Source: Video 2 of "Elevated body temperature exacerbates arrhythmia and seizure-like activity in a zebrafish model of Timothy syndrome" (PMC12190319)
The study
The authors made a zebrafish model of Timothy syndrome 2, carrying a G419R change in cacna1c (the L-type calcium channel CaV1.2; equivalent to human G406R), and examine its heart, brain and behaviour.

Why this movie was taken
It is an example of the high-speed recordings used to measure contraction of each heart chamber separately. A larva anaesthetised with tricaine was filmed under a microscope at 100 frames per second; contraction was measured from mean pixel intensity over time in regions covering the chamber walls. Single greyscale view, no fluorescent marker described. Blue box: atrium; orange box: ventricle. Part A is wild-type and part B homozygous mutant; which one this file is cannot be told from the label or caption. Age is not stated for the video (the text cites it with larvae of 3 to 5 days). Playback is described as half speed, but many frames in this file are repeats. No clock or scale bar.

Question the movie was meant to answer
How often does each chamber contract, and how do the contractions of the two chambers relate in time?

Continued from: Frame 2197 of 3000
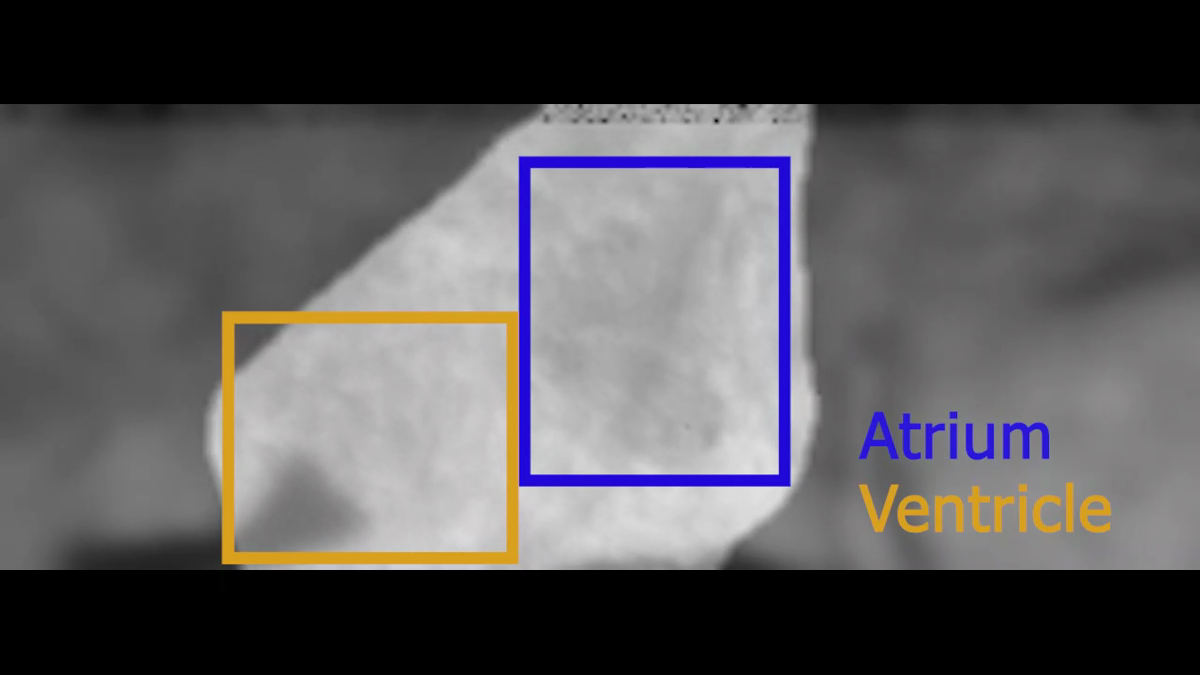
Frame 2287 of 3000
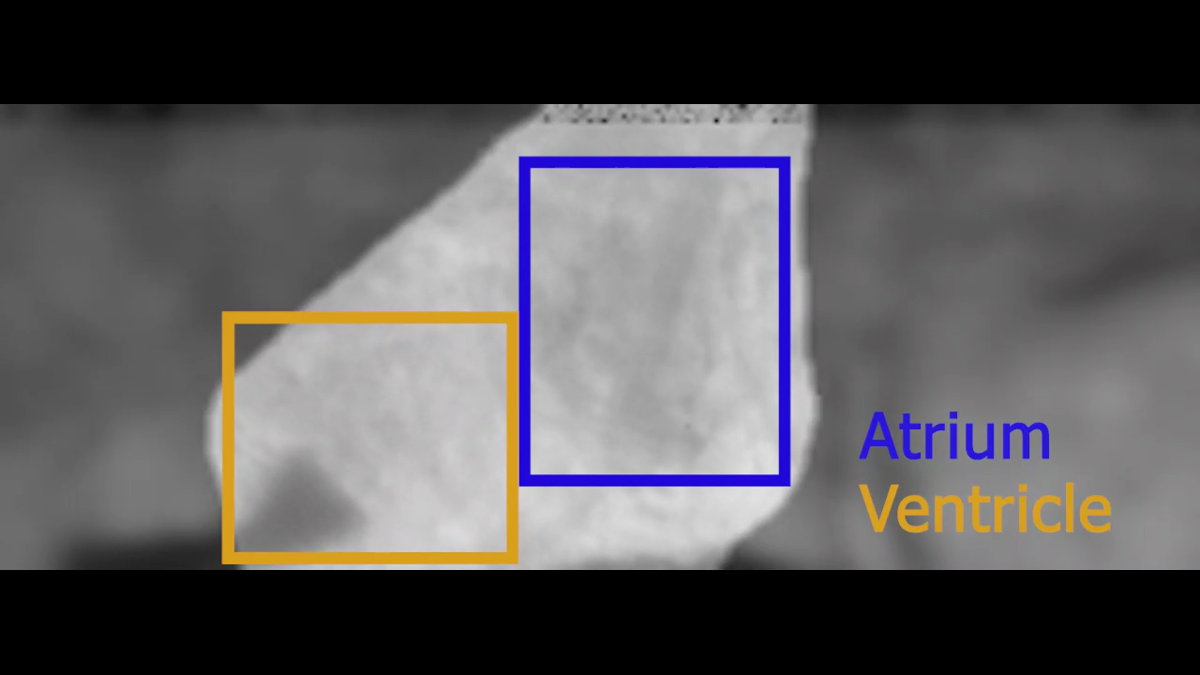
The ventricle again fills and ejects once while the atrium loses its dark content twice. In the first loss, the full atrium shrinks to a narrow wedge and the ventricle darkens, as expected for atrial systole. The atrium then partly refills while the ventricle pales. In the second, the lower atrium clears around a rounded upper dark area, as in the last cycle. By then the ventricle is within a small step of its resting paleness, so most of the ejection is over.

A contracting ventricle that pulls on the atrioventricular canal should stretch the atrium during ejection, so it explains this late clearing poorly. An atrial beat that meets a refractory canal or ventricle fits better. The atrium then refills and stays full beside a pale ventricle for a quiet phase longer than the gap between the two losses. This argues against evenly spaced atrial beats, but not against two atrial beats per ventricular beat: the second may come early, or be followed by a pause. Genotype is undecided.

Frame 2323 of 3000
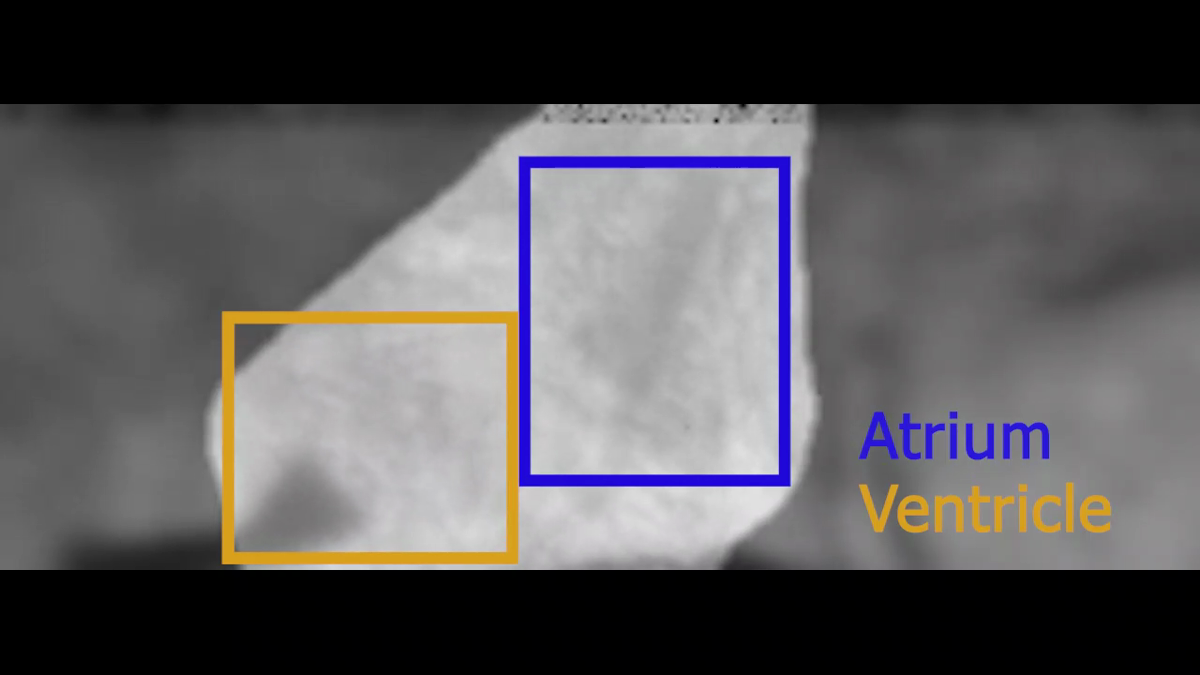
The heart goes through atrial systole and ventricular filling, then the atrium starts to relax as the ventricle ejects. The full atrium clears first in its lower part, leaving a dark upper area that then shrinks to a narrow band. The ventricle dims and becomes mottled over the same steps, as expected if it receives the atrial blood. The atrium then refills, its dark band broadening into a wedge while the ventricle is still dim. The ventricle pales over the later frames and has regained most, but not all, of its resting paleness at the end, so ejection is well advanced.

Lower clearing below a persistent upper dark area occurs early in this main emptying, as it does in the second loss of earlier cycles. The two events therefore begin alike, as two contractions of the same chamber might, although the main one goes on to clear the upper part too. This step ends before a second loss can be judged, so it adds nothing on the conduction ratio or genotype.

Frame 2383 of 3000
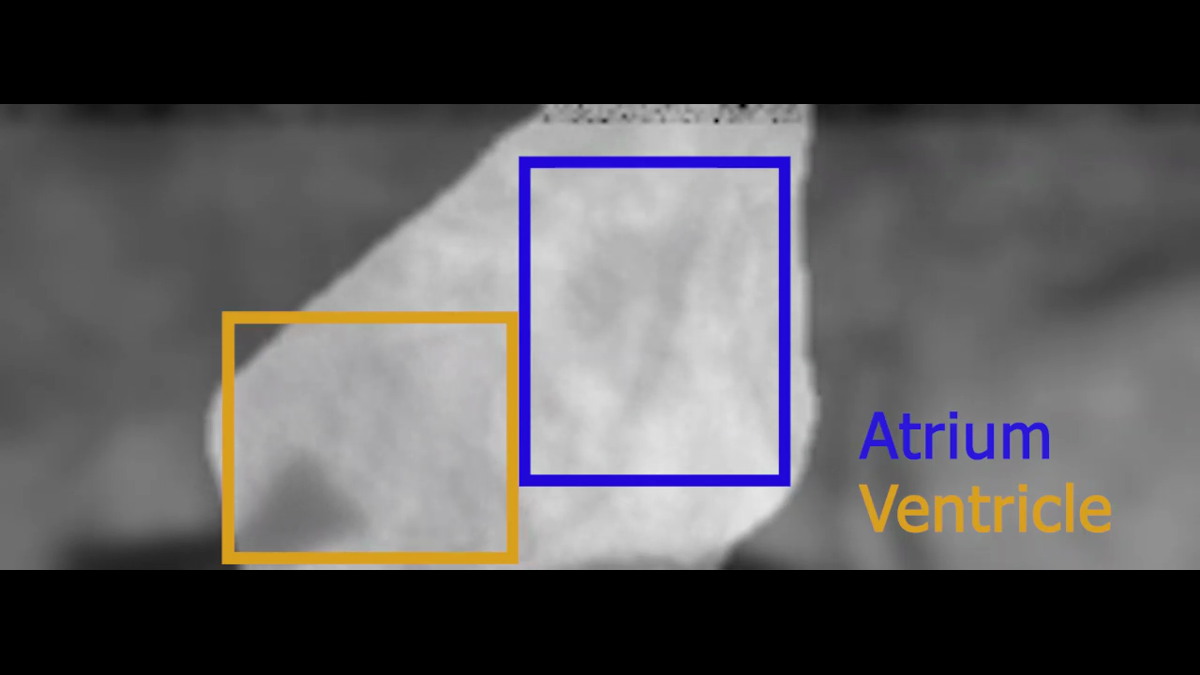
The heart finishes one beat and starts the next, and the atrium loses dark content in both. The partly refilled atrium first clears below a rounded upper dark area, while the ventricle is only slightly dim and still a little mottled. The atrium then darkens quickly and stays full, beside an evenly pale ventricle.

The next emptying begins with almost the same atrial shape, but this time the ventricle changes from pale to clearly darker, as expected for atrial systole that delivers blood. What separates the two losses is thus the ventricle's response, not how the atrium looks at first. Such similarity suggests that the first loss is also an atrial beat, one that reaches a ventricle or canal not yet recovered from its last excitation. Ventricular pull is less likely, since ejection was almost over. The filled phase before the main emptying lasts longer than the gap before the second loss, so these atrial beats would be unevenly spaced, in a 2:1 ratio to ventricular beats. Genotype is undecided.

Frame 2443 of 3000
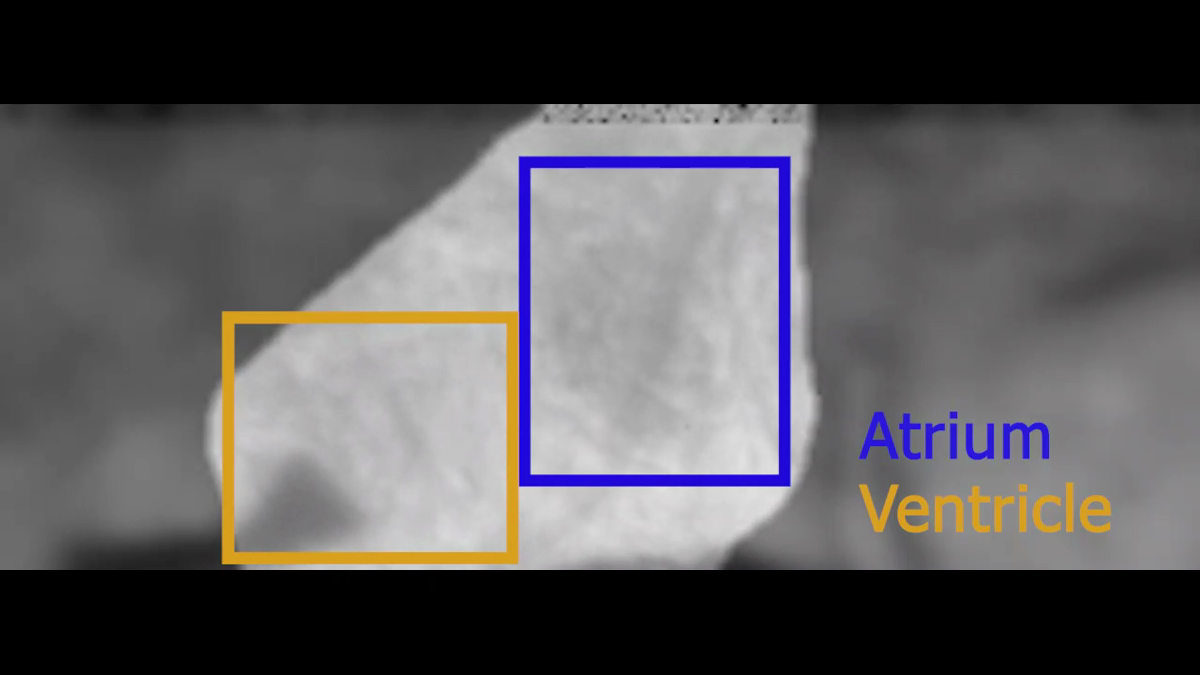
The heart completes the beat that had just begun: the atrium finishes emptying, then refills while the ventricle ejects once, and a second atrial clearing follows. The atrium shrinks to a narrow central band as the ventricle reaches its darkest, most mottled state, as expected at the end of atrial systole. The atrium's dark wedge then lengthens downward as the ventricle pales, so atrial relaxation again overlaps ejection.

When the ventricle has nearly finished paling, the lower atrium clears again to the same paleness as in the main emptying, while the upper area stays dark and then darkens further. The chamber as a whole becomes paler, so this is a loss as well as a shift, and it then darkens beside a pale ventricle. Blood probably moves from the lower atrium toward the upper part, as a contraction against a closed canal would make it do. The ventricle doesn't refill with it. Ejection is too far advanced for ventricular pull to be the simplest cause, so this beat also leans toward a blocked second atrial beat. Genotype remains undecided.

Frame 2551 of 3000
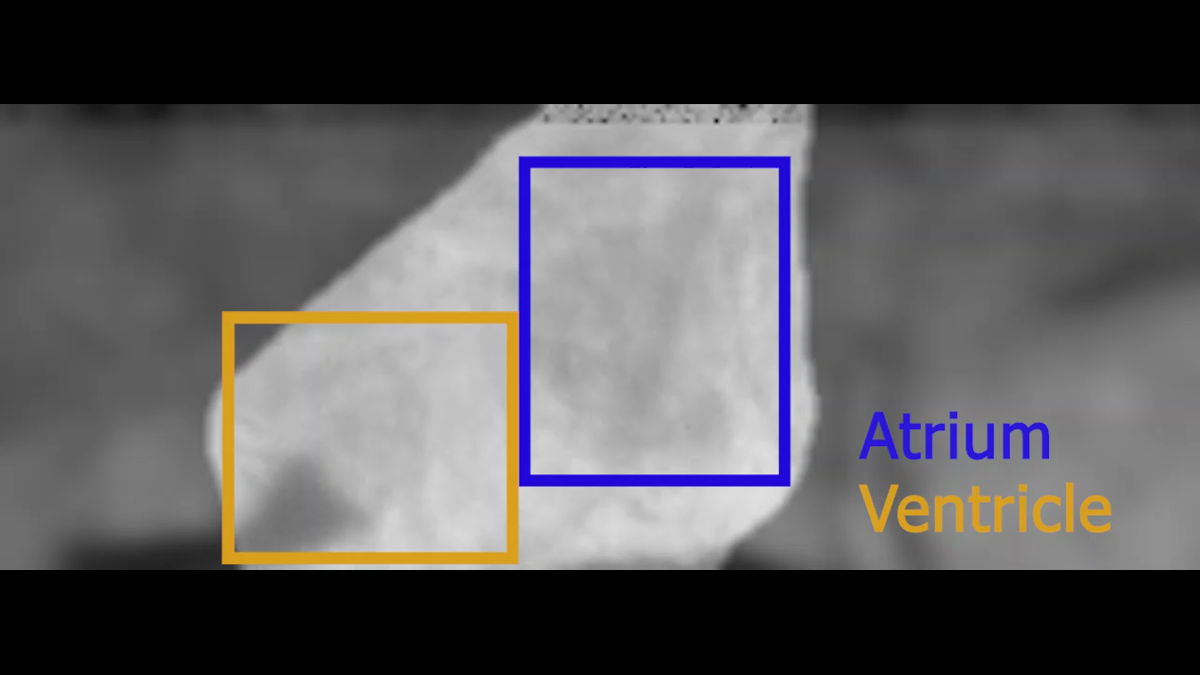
The heart completes another beat with one ventricular filling and ejection, and with two atrial palings. The atrium first stays full beside a pale ventricle, then shrinks to a narrow band as the ventricle turns darker and mottled, again the pattern expected when atrial systole delivers most of the ventricular blood. The atrium then relaxes and its dark area widens, while the ventricle, still mottled at first, pales and nearly regains its resting level. Ejection therefore overlaps the first part of atrial refilling.

The lower atrium then clears again, about 33 frames after the main emptying began, beneath a rounded upper area that stays darker. The ventricle does not darken. The atrium recovers quickly and fills to its broadest over the long phase that follows. The secondary event is thus as regular as the main one, with similar timing and depth from cycle to cycle. Such regularity fits an atrium driven twice per ventricular beat, the second impulse failing to activate the ventricle. Genotype remains undecided.

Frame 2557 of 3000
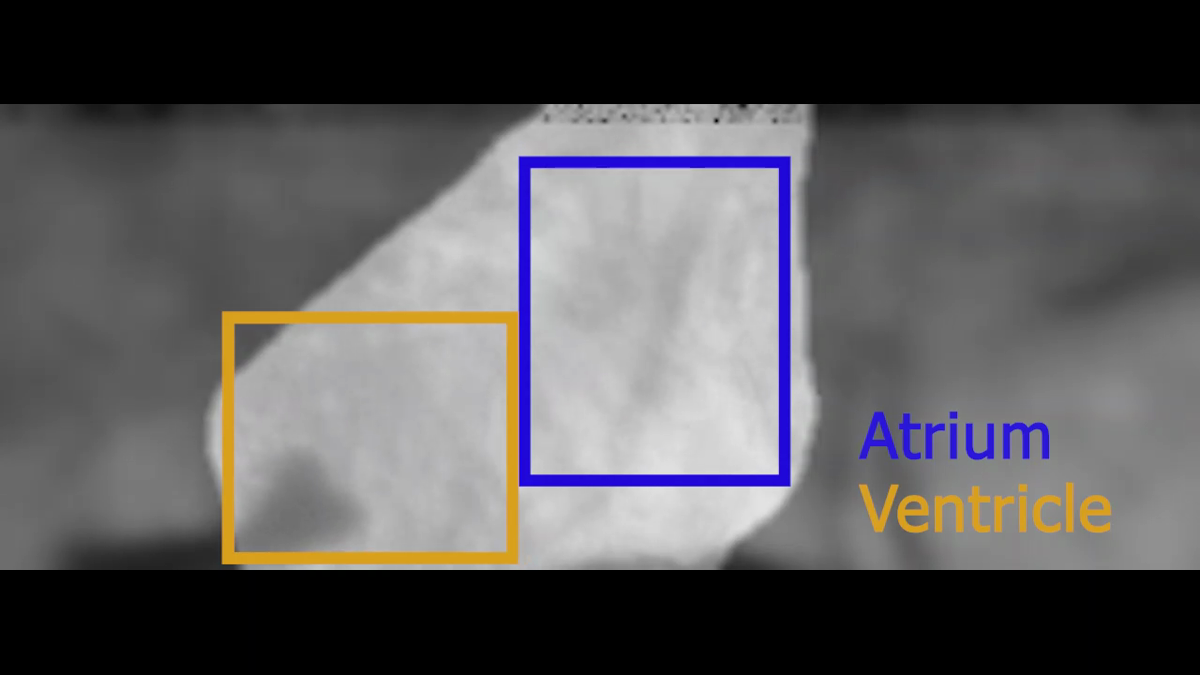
The atrium is contracting again and is passing blood into a resting ventricle. The atrium was full at the start. It clears first in its lower part and along its outer side, and what remains is a dark upper area tapering into an oblique band, so it is mostly but not fully emptied. The ventricle was pale and becomes clearly dimmer over the same few frames, almost as dark as it gets in a beat, but with a smooth look and not yet the mottling seen at the end of earlier atrial beats. Red cells crossing an open atrioventricular canal would explain both changes, although a ventricle moving through focus could add to the dimming.

The ventricle's response marks this as the beat's main emptying and not the later atrial change that leaves the ventricle pale. The lower-first clearing matches earlier main beats, so the atrium seems to contract in a repeatable regional pattern, though I can't place its inflow well enough to infer the conduction path. No ventricular ejection follows yet, so this interval cannot test the conduction ratio or genotype.

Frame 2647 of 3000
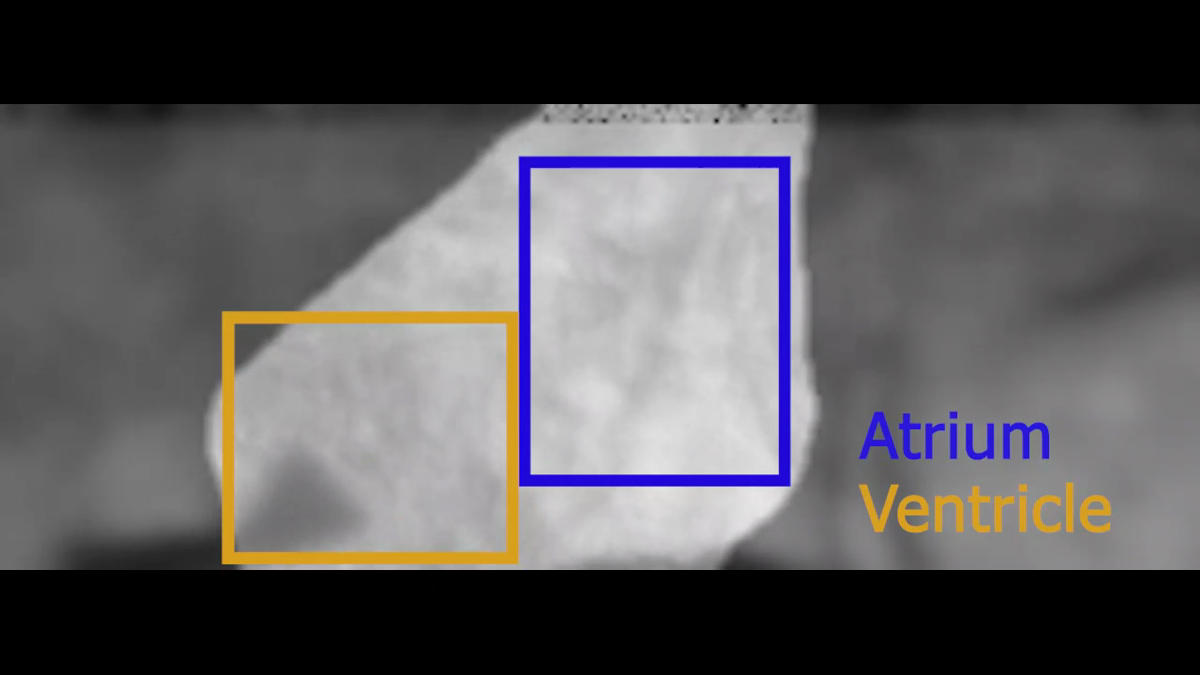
The ventricle fills and ejects once in this cycle, while the atrium probably contracts twice. The main atrial emptying finishes as the ventricle reaches its darkest, most mottled state, and the atrium's dark wedge then broadens downward as the ventricle pales. The lower atrium then clears again beneath a persistent upper dark area, closely matching its shape early in the main emptying, yet the ventricle, almost fully pale by now, doesn't darken. The atrium then darkens across most of its area beside a pale ventricle, until the next emptying turns the ventricle dark again.

The second clearing starts about 34 frames after the main emptying and about 55 before the next, so it is earlier than midway. Every second atrial impulse could be meeting a refractory ventricle or canal, as prolonged CaV1.2 current might cause, with the atrial beats falling in pairs instead of evenly. Ventricular pull on a refilling atrium is less likely, because the ventricle has finished most of its change. The genotype stays open on this cycle alone.

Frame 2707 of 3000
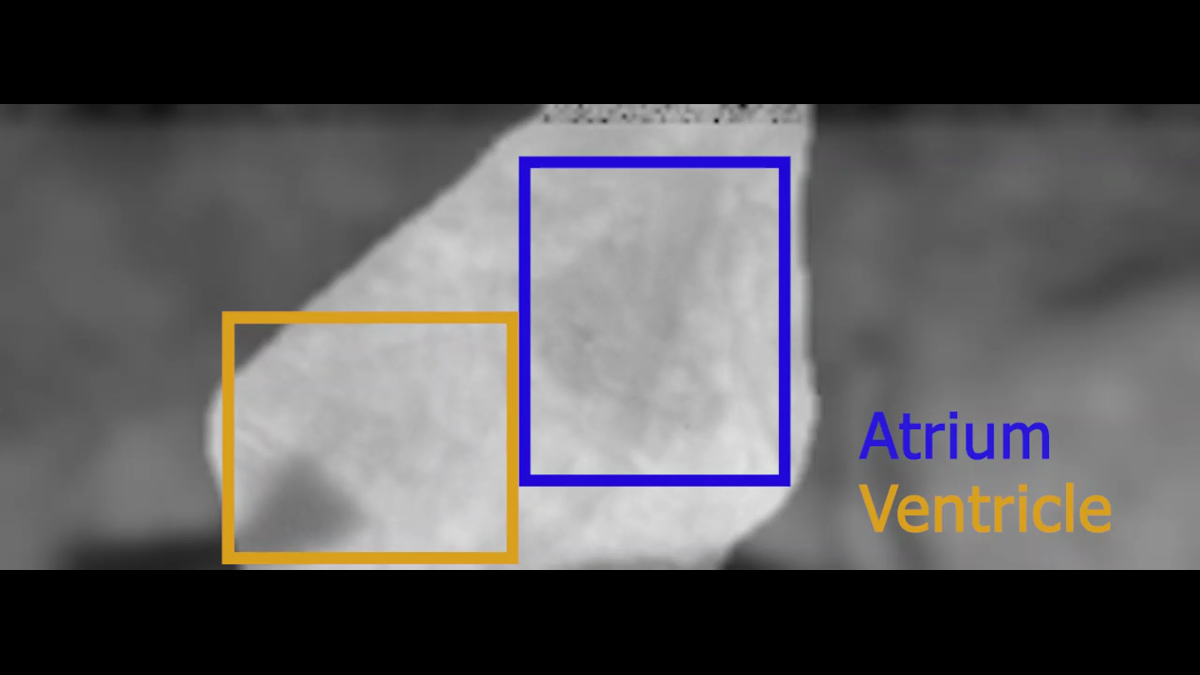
The ventricle ejects the blood from one atrial beat while the atrium refills in two stages, separated by a second paling. The atrium starts nearly empty beside a dark, mottled ventricle. Its thin band then broadens into a diffuse wedge over several steps as the ventricle pales, so atrial relaxation overlaps ejection. The lower atrium next clears beneath a denser, rounded upper area, and within about ten frames the dark field is broad and stays so beside an evenly pale ventricle.

That second change begins about 34 frames after the first, before the midpoint of the beat, and when the ventricle is already nearly pale. Recovery differs too: the atrium needs several steps to regain even a wedge after its main emptying, but fills quickly after this change. Little blood probably left, since the ventricle did not receive any that can be seen. That fits an atrial contraction against a closed canal, shifting blood within the chamber or back toward the inflow. A purely passive deformation is possible but has no obvious driver so late in ejection. Genotype is not settled.

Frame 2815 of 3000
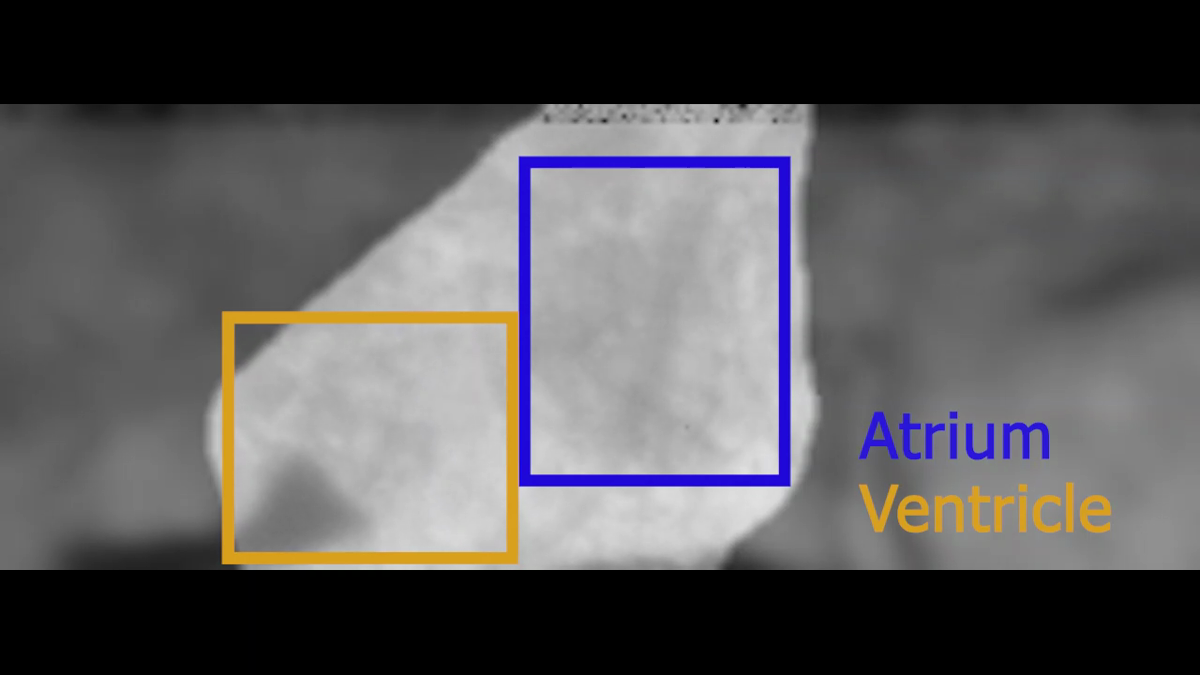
The heart completes one clear atrial emptying followed by one ventricular filling and ejection, and the atrium then pales a second time. The atrium stays full beside a pale ventricle, then shrinks to a narrow oblique band as the ventricle turns dark and mottled, as expected if atrial systole fills it. The atrium then relaxes and refills more slowly, its dark area widening to a wedge. The ventricle is still mottled as this begins and pales alongside it, so ejection again overlaps atrial filling.

About 34 frames after the main emptying, the atrium clears again: its lower part becomes as pale as before, while a rounded upper area stays darker. The ventricle is nearly at its resting paleness and does not darken. The atrium then recovers quickly, spreads to fill the chamber and remains full. Refilling is therefore interrupted, as in the other cycles. One ventricular beat for two atrial events remains the pattern, and the second looks like an atrial beat that is not conducted.

